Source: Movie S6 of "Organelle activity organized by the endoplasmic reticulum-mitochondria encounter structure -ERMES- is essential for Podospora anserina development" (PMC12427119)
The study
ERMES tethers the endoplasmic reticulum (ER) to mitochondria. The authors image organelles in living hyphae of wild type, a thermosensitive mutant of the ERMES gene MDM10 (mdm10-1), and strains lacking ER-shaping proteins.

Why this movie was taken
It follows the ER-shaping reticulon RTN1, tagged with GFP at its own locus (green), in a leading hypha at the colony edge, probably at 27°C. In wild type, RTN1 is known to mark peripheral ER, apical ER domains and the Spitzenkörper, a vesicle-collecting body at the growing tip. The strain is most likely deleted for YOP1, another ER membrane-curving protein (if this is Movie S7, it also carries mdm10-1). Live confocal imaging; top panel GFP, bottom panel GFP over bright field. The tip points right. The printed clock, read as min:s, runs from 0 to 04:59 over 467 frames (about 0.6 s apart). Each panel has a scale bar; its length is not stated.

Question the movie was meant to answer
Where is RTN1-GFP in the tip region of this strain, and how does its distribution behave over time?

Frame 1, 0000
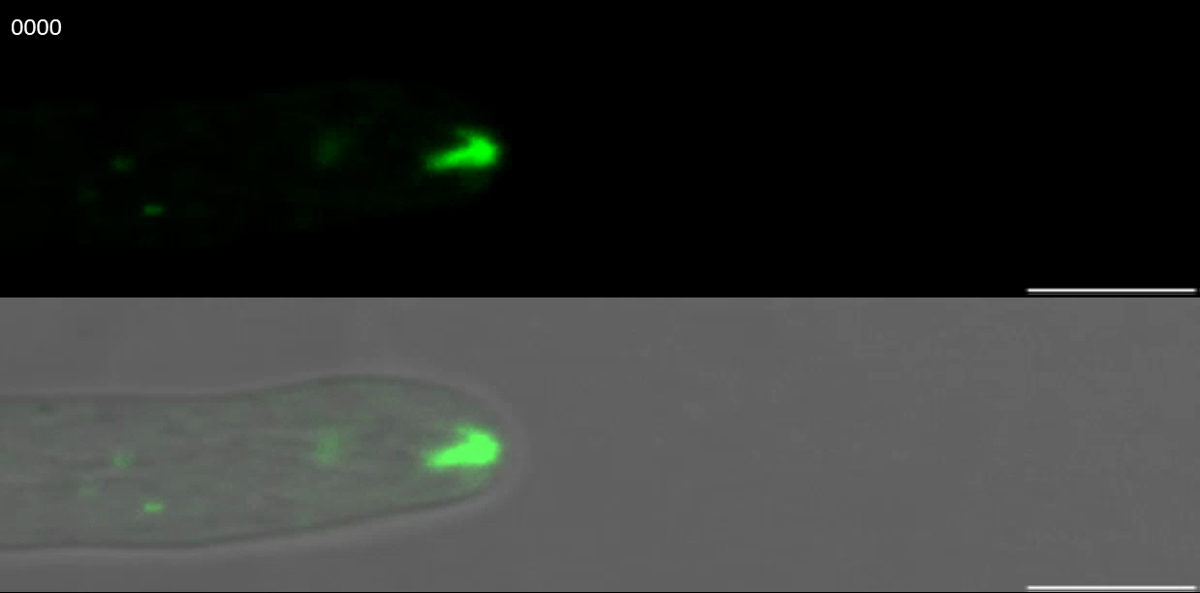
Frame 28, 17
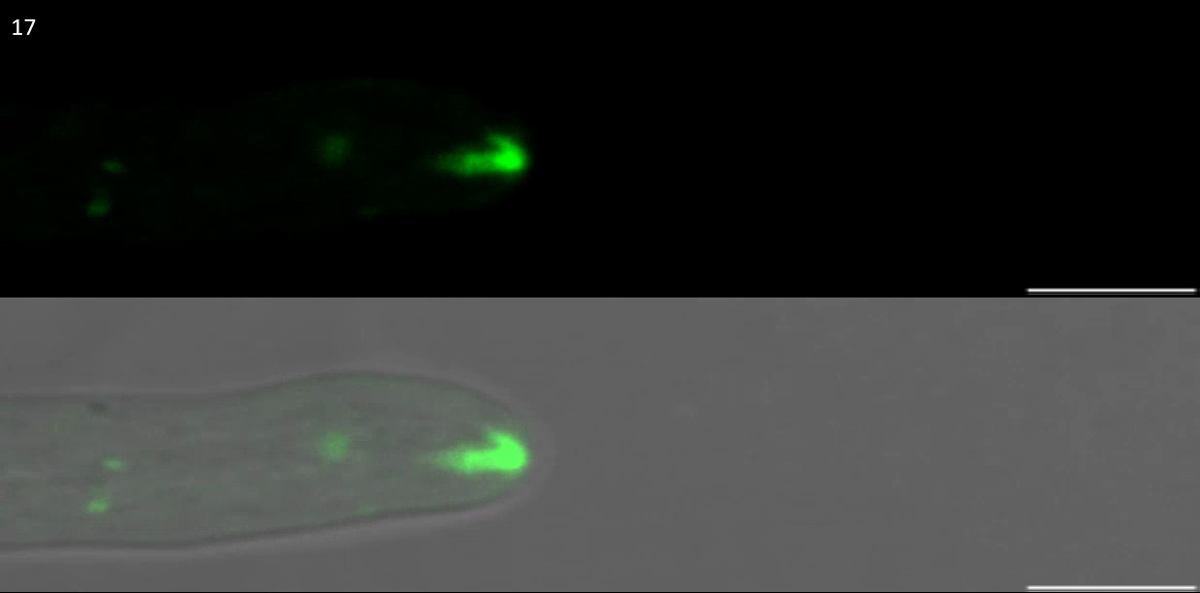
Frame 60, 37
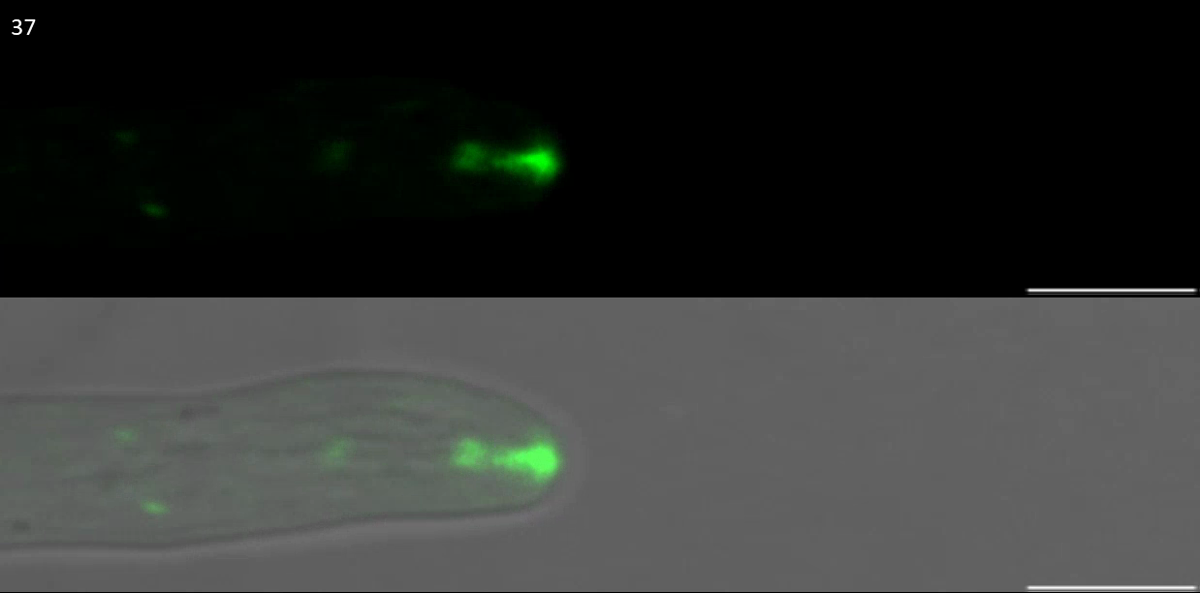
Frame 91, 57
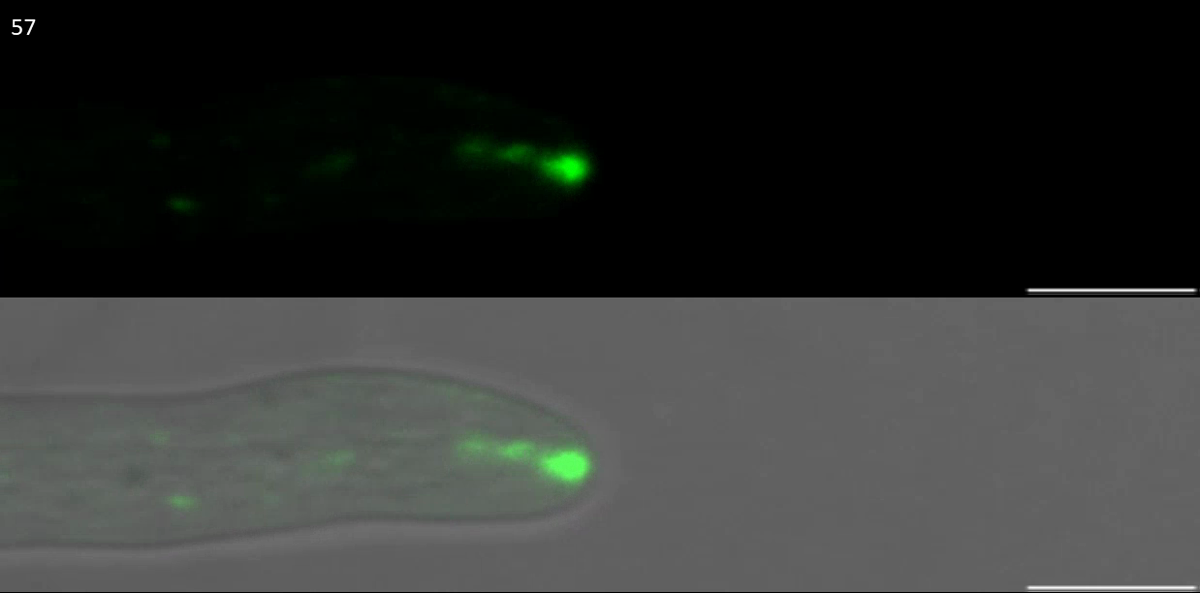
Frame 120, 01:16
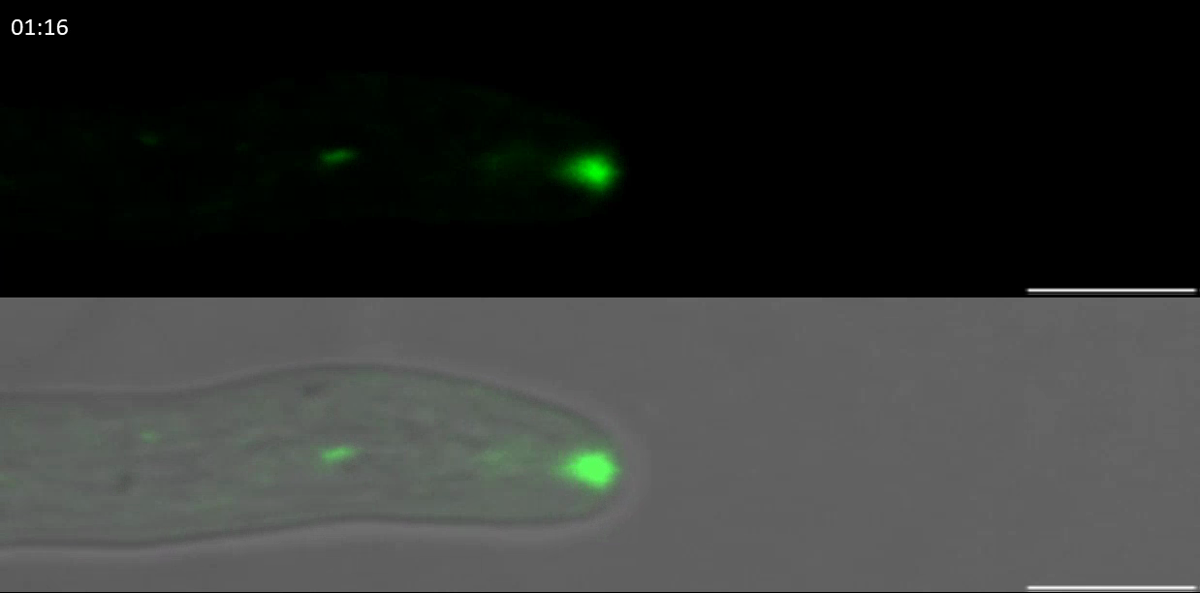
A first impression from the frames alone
RTN1 is concentrated in an enlarged apical mass, although loss of YOP1 is reported to remove apical ER patches seen with a luminal marker. Frames: at every stage nearly all bright RTN1-GFP lies in one mass at the apex, and peripheral ER is barely visible. The summary estimate puts 60-80% of the signal within 2.4 scale bars of the tip into the last half bar, against about a fifth in two companion movies of inferred genotype. Known: without YOP1, the apical patches of a luminal ER marker become virtually undetectable [PMC8546617], and excess reticulon constricts ER tubules in other organisms. Inference: the two results fit if RTN1 over-accumulates in apical ER when YOP1 is absent and makes highly curved membrane with little lumen. A luminal marker would then report a loss where membrane has actually gathered. Display clipping and the unconfirmed strain limit this.

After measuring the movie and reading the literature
Without YOP1, reticulon gathers at the fungal tip
In one growing hypha that very probably lacks the membrane-bending protein YOP1, most of the related protein RTN1 seen near the tip sits in a spot at the very end instead of in the usual ER patches behind it, which the source paper already reports and plots.

What could not be tested comes first: no luminal, membrane or Spitzenkorper marker accompanies RTN1 in this hypha, and its genotype (Movie S6, YOP1 deleted) is inferred from file order and content.

A growing Podospora hypha normally carries the reticulon RTN1 in peripheral ER, in ER patches in roughly the first 15 um, and in a spot at the Spitzenkorper. In this hypha the spot dominates and bright patches are missing.

The observation holds for this one cell. The last half scale bar contains a median 61% of the shown GFP in the tip region, against 19% in the wild-type movie, 19% in mdm10-1 and 30% in the double mutant. In 156 of 156 measured frames the share exceeds every measured frame of the other three movies. With an assumed hidden black floor of 10 grey levels this stays 156 of 156 against wild type and mdm10-1, and 150 of 156 against the double mutant. The exact percentage depends on display (33-47% with floors of 20 to 5 levels). The word 'enlarged' is weak: area above half-maximum is 0.91 um2 against 0.66 in wild type and 1.46 in mdm10-1. An abrupt rise near frame 165 is a refocus.

The source paper reports the result. Its text says that without YOP1 the RTN1-labelled apical domains are virtually abolished and the Spitzenkorper signal is concomitantly increased; Fig 5B-C shows this in several hyphae with settings adjusted to avoid saturation.

The interpretation divides. That RTN1 gathers at the tip when YOP1 is absent is supported. The claimed conflict with the luminal marker is weak: that marker reported loss of patches, and RTN1, a membrane protein, reports the same loss. The mass lies about 0.9 um from the tip, where RTN1 marks the Spitzenkorper core in wild type. In fly and COS-7 cells with excess reticulon, luminal marker stayed visible in puncta.

One point speaks for the first reader. In the wild-type hypha pictured in Fig 4A, luminal ER-GFP shows no bright tip spot (by eye), so the RTN1 tip pool may hold little lumen. This also fits RTN1 on vesicles, which the same group suggested in 2021, and it holds in wild type, so it does not point to YOP1 loss. Fig 4 and supplementary Figs S1-S2 contain no yop1-deleted hyphae.

Verdict: real, and already in the source paper. The nature of the tip membrane and the cause of the gathering remain untested; imaging RTN1 with luminal and membrane markers in the same yop1-deleted tip would decide it.

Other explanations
1. Lumen-poor, reticulon-crowded ER that a luminal marker misses (first reader), about 10%. For: RTN1 gathers where luminal patches are lost; in WT at 27C luminal ER-GFP shows no bright tip spot comparable to RTN1's in the one hypha pictured (Fig 4A, a check, by eye), so the RTN1-rich tip pool may indeed hold little lumen, though in WT too; reticulon excess constricts ER. Against: RTN1, a membrane protein, also loses the apical patches, so the luminal report of patch loss was not misleading; the mass lies about 0.9 um from the tip, at the Spitzenkorper, not where WT patches lie; in fly and COS-7 cells with excess reticulon the luminal marker stayed visible in puncta.
2. RTN1 on Spitzenkorper vesicles rather than ER, suggested for WT in 2021. The lack of a luminal tip spot in Fig 4A fits this equally. About 35%; compatible with the best explanation.
3. Higher total RTN1. Fig 5C falls behind the tip as it rises at the tip, which fits redistribution; I found no protein measurement. About 10% as main cause.
4. Display scaling, clipping or focus as the whole cause, about 3%: excluded as sole cause for s05 and s06 by checks and by Fig 5B-C.

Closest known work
PMC12427119 (opened): nearest. Same tagged protein, genotype and finding, plotted by line scan in Fig 5C. Left as new: only the untested lumen-poor idea, and a per-frame share for one hypha. PMC8546617 (opened): luminal apical patches virtually undetectable without YOP1; RTN1 in the Spitzenkorper core in WT; the passages read do not show RTN1-GFP in yop1-deleted hyphae. PMC6876568 (opened): excess reticulon constricts and fragments ER in fly and COS-7 cells, with luminal marker still visible in puncta; other organisms, overexpression. Searches gave no nearer paper by title or opening.

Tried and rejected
Clipping, black floor and gamma as causes: they move values, not the contrast with s05 and s06; with a floor of 10 levels 6 of 156 frames no longer exceed the s08 maximum. Splices or repeats: none identical. The jump near frame 165 as biology: refocus. The correlation of apical sum with the rest (-0.44) is not used as evidence of exchange, since focus drift could give it. 'Enlarged' mass: not clearly supported by area. First measuring run failed on the other movies because of a scale-bar threshold, repaired in a check.

